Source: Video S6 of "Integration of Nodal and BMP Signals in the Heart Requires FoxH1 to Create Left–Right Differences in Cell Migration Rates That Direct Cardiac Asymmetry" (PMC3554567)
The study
The authors film heart muscle precursors in living zebrafish embryos during early heart tube formation, track atrial cells, and compare their movement on the left and right when Nodal or Bmp signalling is altered.

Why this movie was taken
It is the example for a midway mutant, homozygous for a nonsense mutation in FoxH1, a transcription factor of the Nodal pathway. Other movies show wild-type and morpholino-injected embryos. The embryo carries a myl7:eGFP transgene (the caption prints "myl17"); green marks myocardial cells, which at this stage form the disc-shaped cardiac cone. The paper does not identify the green signal at the sides of the field. Single panel, dorsal view, with anterior, posterior, left and right labelled in the first frame. Confocal stacks merged to one plane per time point; anaesthetised embryo in agarose at 29°C. Filming starts at 19–20 hours post-fertilization; movies in the study average 4.5 h. Frame interval not stated; no clock or scale bar visible.

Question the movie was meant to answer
In which direction and how fast do myocardial cells move on the left and right of the heart field in this mutant?

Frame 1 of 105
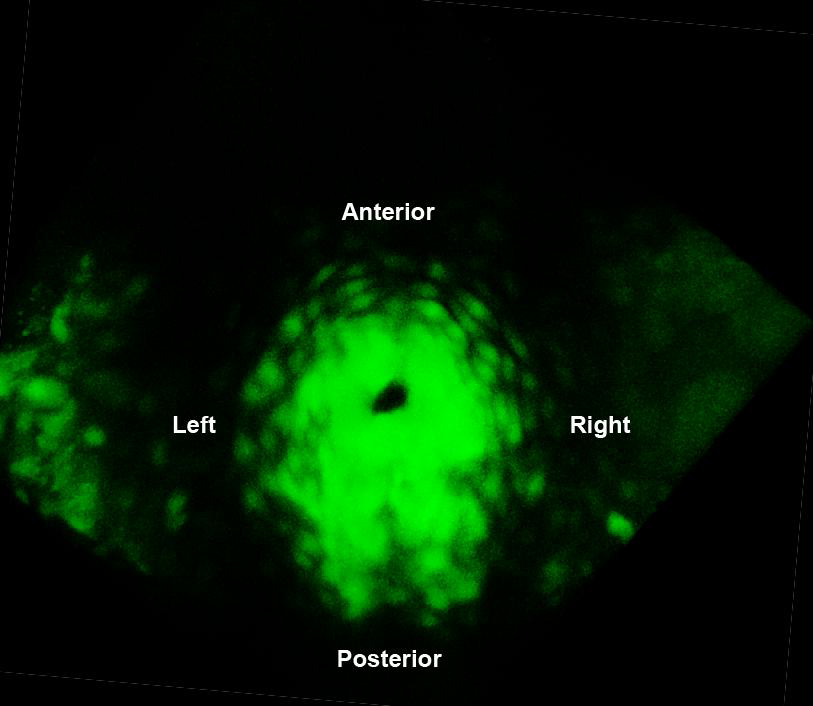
Heart muscle precursors from the left and right lateral plate mesoderm have already met at the midline and joined into a cardiac cone, the shallow disc that will become the heart tube. myl7:eGFP reports their myocardial differentiation: a bright, continuous mass surrounds a small dark opening, probably the cone's central lumen. Posteriorly two bright lobes are still separated by a notch, suggesting that fusion is less complete there. Dimmer, separately visible cells curve around the anterior and lateral margins. From known fate maps, central cells are mainly ventricular and peripheral cells mainly atrial, so this rim probably includes atrial precursors with weaker or later reporter expression. Dense, overlapping bright cells cannot be told apart in the centre of the merged stack.

In wild-type embryos, the Nodal ligand Southpaw signals in the left lateral plate mesoderm. Left cardiac cells then move faster than right ones, and the cone rotates clockwise in dorsal view as it shifts leftward and extends into a tube. FoxH1 helps Smad proteins switch on Nodal target genes, and midway homozygotes were reported to lack southpaw expression in the lateral plate mesoderm and to fail at cardiac jogging (PMC3102743). This mutant therefore tests whether cells still move directionally, and at unequal speeds, without that left-sided signal.

For now the cone lies near the midline with broadly similar halves, although its opening is slightly oblique. One frame cannot reveal direction or speed.

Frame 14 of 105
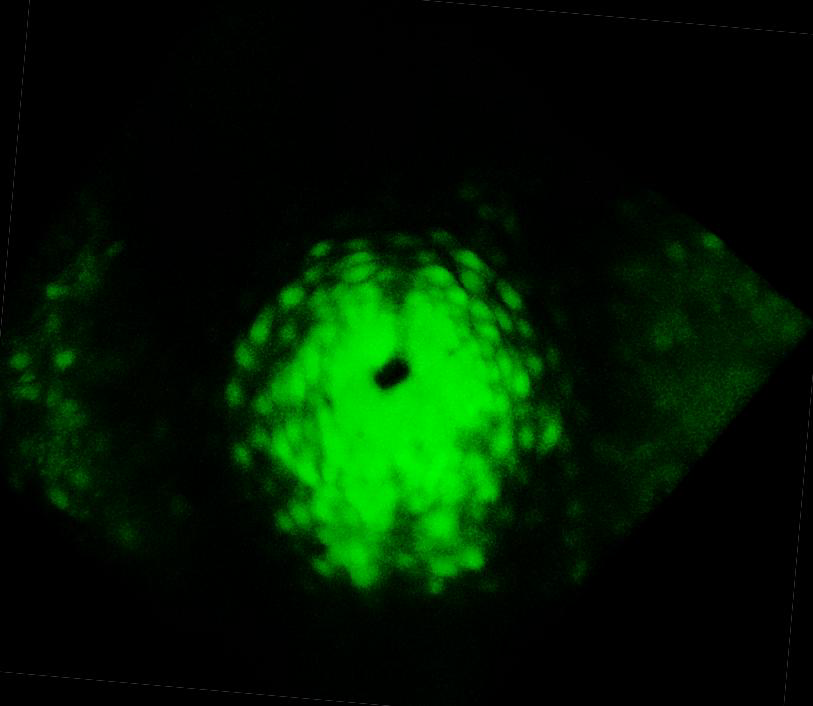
The cardiac cone is moving anteriorly as a coherent sheet, with no clear left–right bias so far. Its lumen, anterior rim and posterior lobes all advance a similar distance, and the lumen stays near the midline with nearly the same oblique tilt. Recognisable cells at the left and right margins advance by roughly similar amounts, both farther than the lumen, while edging slightly outward. Embryo drift could contribute to the shared shift, but it would not explain these extra marginal movements. A clockwise turn would carry right cells posteriorly relative to the lumen, so the matched advance argues against much rotation yet.

This is consistent with the cells still migrating directionally despite the FoxH1 mutation, but without a strong difference in speed between sides. Rim cells also stand out more brightly, probably because newly differentiating, likely atrial, precursors are accumulating myl7:eGFP. A faint midline groove now shows anterior to the lumen, perhaps the seam where the two heart fields fused; the posterior notch remains open.

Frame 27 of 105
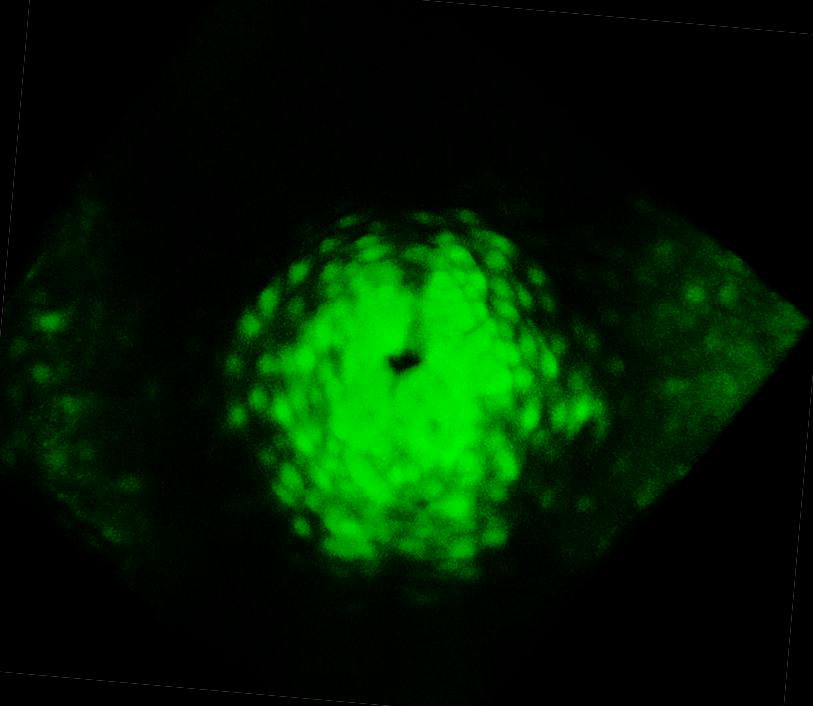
The cardiac cone is broadening rather than lengthening, while cells on both sides keep moving with no clear speed advantage on the left. Its area grows by roughly a tenth, mostly because the right margin spreads outward. The two posterior lobes draw anteriorly, and the notch between them partly fills with dimmer reporter-positive cells, so fusion is probably progressing there but is not complete. The lumen narrows along the anterior–posterior axis, perhaps because myocardium closes in around it, although overlying bright cells in the merged stack could also mask it.

Recognisable margin cells travel equal distances in different directions: left cells go almost straight anteriorly, right cells anteriorly and outward. The lumen also drifts rightward, so part of this difference may be whole-embryo or whole-cone displacement. Left cells do gain slightly on right cells in the anterior direction, but this amounts to only about two degrees of clockwise turn, too little to count as rotation. A cluster on the right margin brightens and extends outward, probably combining migration with new myl7:eGFP expression in atrial precursors. So far there is no clear leftward shift of the cone.

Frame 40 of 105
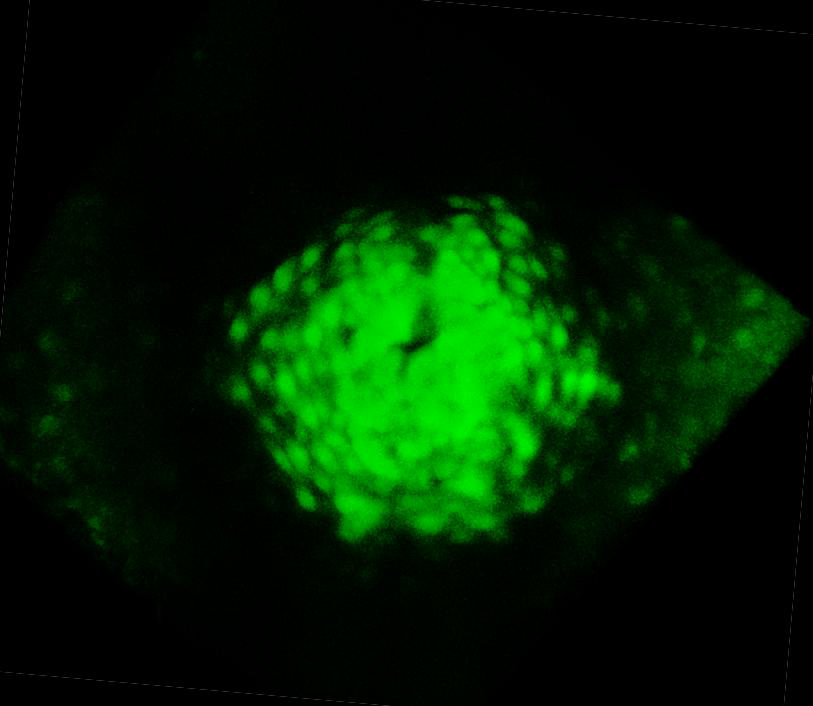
The cardiac cone keeps broadening as it advances anteriorly, with its anterior–posterior length almost unchanged. Its anterior rim and posterior edge move forward by similar amounts, while its sides spread. The lumen shrinks gradually to a narrow oblique slit, with a hazier extension along the midline groove in front of it, perhaps because myocardium closes over the slit or shifts in depth.

Recognisable cells at the left and right margins move anteriorly by similar amounts, again farther than the slit. Most of the cone also shifts slightly rightward, so that component may be embryo drift. Because neither side falls behind relative to the lumen, there is still no convincing clockwise turn or leftward displacement, consistent with a lost or weakened left-sided Nodal response. The slit's slant is not good evidence of rotation, since the opening is also changing shape.

A thin spot to the left of the lumen darkens gradually into a small gap, perhaps where cells separate or the sheet thins. The posterior margin still shows a notch, so the two fields are not smoothly joined there.

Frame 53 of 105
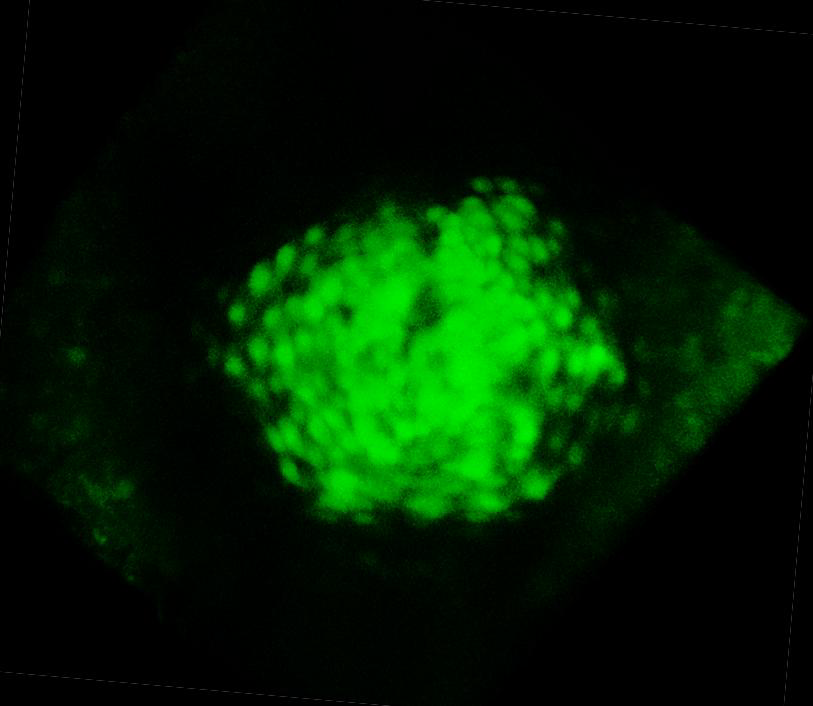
The cardiac cone reaches its broadest extent in this interval as cells on both sides migrate anteriorly. Its anterior rim and posterior edge advance by similar amounts, so it widens without shortening. Left and right margin cells cover broadly similar distances, the left slightly more. The left posterior lobe travels somewhat farther and outward, but this is unlikely to be a clockwise turn: right cells keep pace with the lumen, right posterior cells do not swing leftward, and the whole sheet turns by only about one degree. The right anterior shoulder even projects slightly ahead of the left. The broadening is more consistent with bilateral spreading, or with the cone changing shape in depth, and fits a lost or weakened left-sided Nodal response.

The lumen has not simply closed. Its oblique posterior slit fades, while the hazier opening persists anteriorly, now aligned more along the midline. Myocardium probably covers part of it or shifts in depth. The small gap on the left persists and moves anteriorly with its neighbours, so it is probably a real discontinuity in the sheet.

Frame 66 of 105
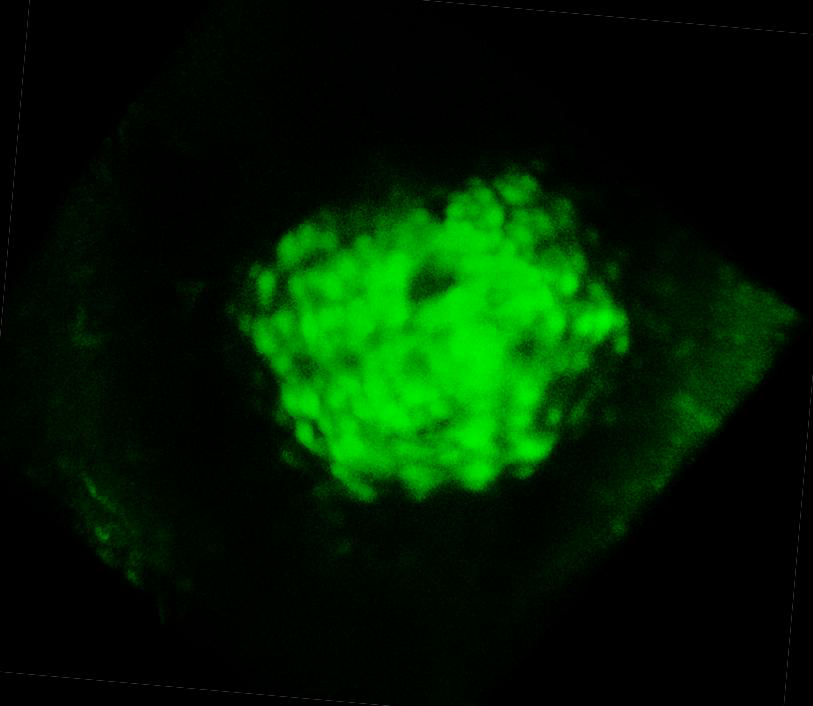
The cardiac cone is switching from broadening to compaction, as left margin cells turn medially while still advancing anteriorly. The right marginal cluster moves almost straight anteriorly over a similar distance, so the sides now differ more clearly in direction than in speed. The lumen shifts rightward only slightly, making whole-embryo drift an incomplete explanation. Left rim cells that stood apart now crowd into the main sheet, probably through convergence or the margin folding in depth; the merged stack cannot separate these.

Left cells moving inward could suggest a clockwise turn, but right cells still do not fall behind the lumen and posterior cells do not swing leftward. Strong rotation therefore remains absent, as expected if the left-sided Nodal response is weakened.

The anterior lumen becomes darker and wider, with a more transverse axis, so the myocardium is reshaping around it rather than sealing it. The small left gap fades early in this interval, so it was transient, or is now covered by neighbouring cells.

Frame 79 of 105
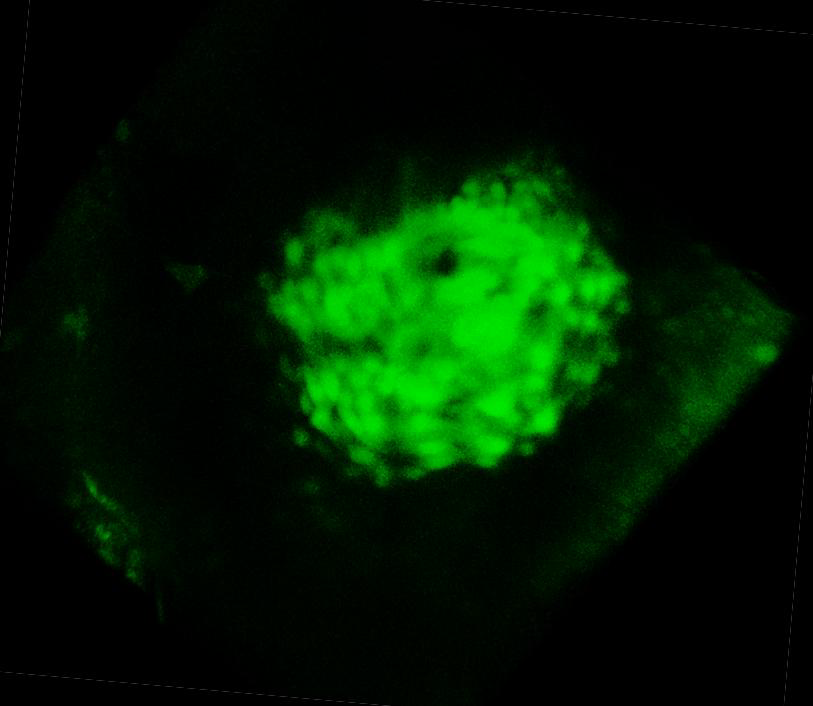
The cardiac cone is becoming narrower and shorter as marginal cells on both sides keep advancing anteriorly. The left margin again moves inward while the right cluster goes almost straight forward, over similar total distances. Relative to the lumen, which also edges rightward, both sides converge on the midline. The right margin gains anteriorly on the lumen while the left only keeps level with it, so the sheet skews slightly counterclockwise, the opposite of the normal turn. Faint signal at the left side of the field stays put, so embryo drift is an unlikely cause. Clear clockwise rotation is still absent, as expected with a lost or weakened Nodal response.

The lumen's dark core contracts to a small, rounder spot as its left side becomes hazier; myocardium is probably closing in or overlapping it in depth. Thin spots just inside the left margin link into a crease, probably where the sheet buckles or thins as it compacts. At the left posterior edge, neighbouring cells draw together across a notch in the margin and begin to enclose it as a gap. The anterior clusters on both sides dim, more likely because cells shift in depth than because they lose myl7:eGFP.

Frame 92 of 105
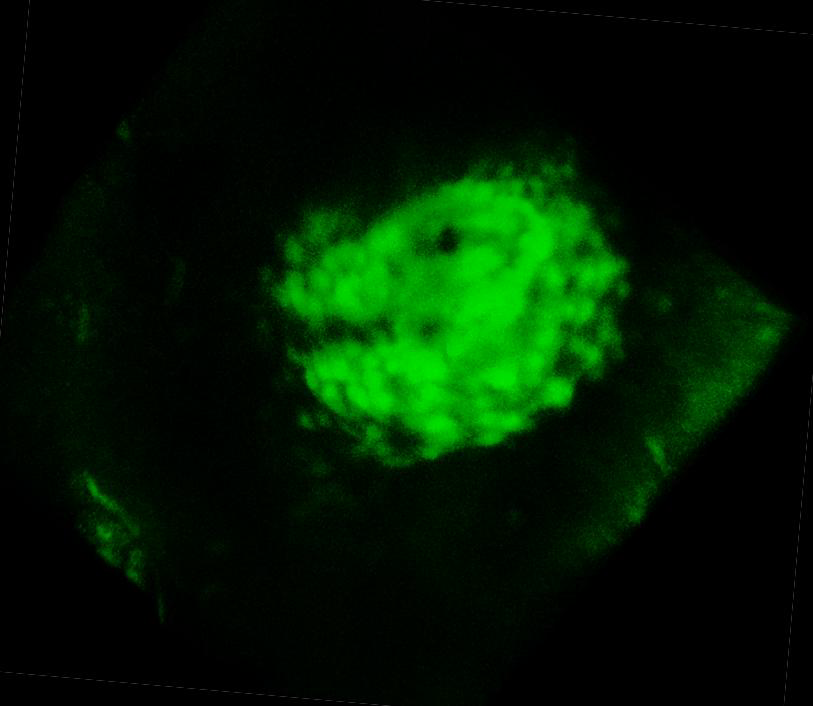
The cardiac cone is still moving anteriorly, but its centre now leads the margins: the lumen advances farther than marginal cells on either side, reversing the earlier pattern. Both margins slow to roughly similar rates, the left moving slightly inward and the right almost straight forward. Posterior cells on both sides advance more than the lateral margins and by similar amounts, and the right posterior cells do not swing leftward. A clockwise turn or leftward displacement therefore remains unsupported, as expected if FoxH1 loss removes or weakens the left-sided Nodal response.

The sheet is also reshaping in depth. A smoother, oval inner domain becomes distinct around the small lumen, bordered on the right by a curved ridge that stays bright while its surroundings dim, with separate rim cells outside it. This is probably central, likely ventricular, myocardium rising or tilting relative to atrial precursors; such tilting could itself make the projected lumen advance faster. The left crease widens toward an inner gap, and the gap enclosed at the left posterior margin becomes more distinct and persists, suggesting that compaction is locally folding or thinning the sheet. The right anterior cluster dims further.

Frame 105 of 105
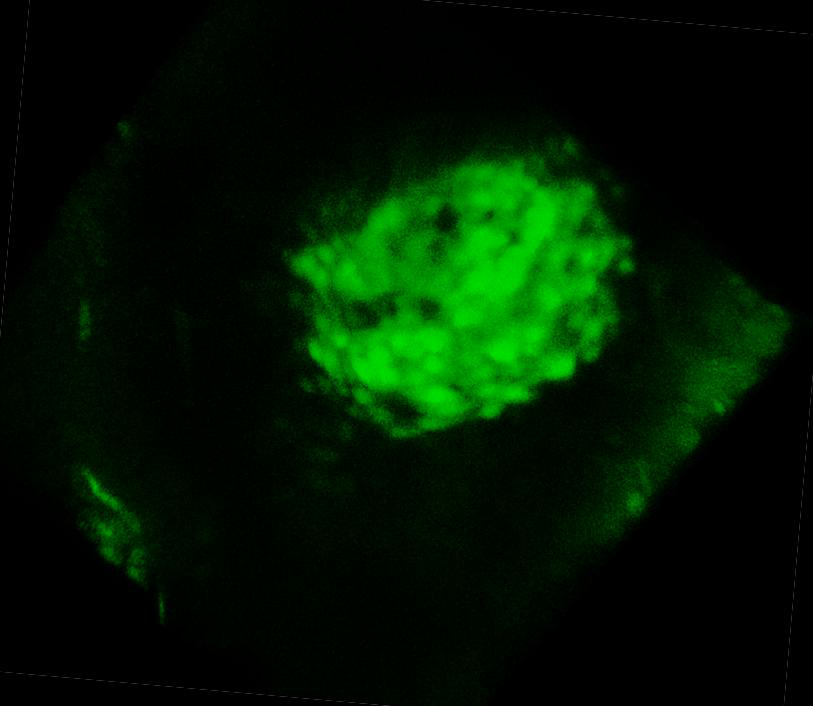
The cardiac cone ends the movie still moving anteriorly and compacting, without a clear turn. Its posterior edge again outpaces the anterior rim. Left and right margin cells advance at least as far as the lumen, so the centre's earlier lead was temporary. Left anterior cells also move inward, and the outermost of them dim, probably by shifting deeper. Late in the interval, reporter-positive cells bridge the outer end of the left crease, leaving enclosed gaps; the crease was therefore not a lasting split. The gap near the left posterior margin persists. The smooth central domain becomes patchier beside the lumen, perhaps through continued folding or thinning.

Across the movie, both sides migrate mainly anteriorly at broadly similar speeds, and the lumen never shifts leftward. This fits FoxH1-dependent Nodal signalling being needed for the left-sided speed advantage and rotation, but not for directional migration itself. Absolute speed, or slowing relative to wild type, cannot be judged without a scale and frame interval.

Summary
Heart muscle precursors marked by myl7:eGFP form a cardiac cone around a lumen. Elsewhere, left-sided Nodal signalling makes left cells move faster, turning the cone clockwise and shifting it leftward. This FoxH1 mutant tests movement without that response; midway homozygotes were reported to lack southpaw expression in the lateral plate mesoderm and to fail at jogging (PMC3102743). No clock is shown, so times are frame numbers.

At frame 1 the two heart fields have joined, leaving a posterior notch. Through frame 27, both sides move anteriorly and the cone begins to broaden, while rim cells become more distinct, probably as differentiation continues. By frame 53 the cone is at its broadest, about as long as at the start, with its oblique slit fading and a hazier anterior opening visible. Left margin cells then turn medially, and by frame 79 the cone is narrower, shorter and creased on the left. By frame 105 it remains a compact, nearly coherent sheet containing gaps; no tube has extended. Its right anterior part leads and it lies right of its starting position. Drift may contribute early, but faint signal at the left side of the field stays put from frame 53 onward, which argues against drift later. Tilting or folding in depth probably accounts for some of the shape change.

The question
Myocardial cells on both sides move mainly anteriorly at nearly equal relative speeds (left about 0.96 of right over the movie). The same measurement in the study's wild-type example gives left cells about twice the speed of right cells. Frames 1–53 show matched advance with some broadening and at most about two degrees of net clockwise turn, against about sixteen in the wild-type example over the same number of frames. Frames 53–79 show left cells turning medially while right cells go almost straight forward; from 66 to 79 the right margin gains anteriorly, skewing the cone slightly counterclockwise. Right cells do not fall behind and the lumen does not shift leftward, so the expected clockwise turn is absent.

The movie answers direction and left–right comparison. Absolute speed is not answerable without a scale and frame interval. Projection and one embryo per condition limit confidence in FoxH1's role.

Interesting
1. The lumen becomes anteriorly off-centre: its distance to the anterior edge roughly halves between frames 1 and 105, mostly after frame 53, while its distance to the posterior edge changes little. Both anterior shoulders dim from about frame 66. Anterior myocardium may fold under on both sides, or the cone may tip; in wild type it is the right side that involutes (PMC9492702). Confidence is moderate, since the opening's identity is uncertain around frame 53. Tracking nuclei in the original stacks, with side views, would separate these.

2. Gaps develop within the left sheet (frames 66–105). The crease grows from thin spots just inside the margin, whereas the left posterior gap is a marginal notch that neighbouring cells close off, so not every gap is a tear. A right-sided thin patch is also present but fades after frame 79. Compaction may buckle the epithelium or loosen junctions locally. Membrane and ZO-1 labelling in several mutants and siblings would show whether junctions are lost and whether the left is consistently affected.

3. A right marginal cluster grows from one bright cell at frame 1 and brightens by roughly half by frame 27, while the cone as a whole does not. It could be late-differentiating atrial precursors, but movement into focus is equally possible, so confidence is low. Photoconverting these cells and following atrial myosin (myh6) expression would test this.

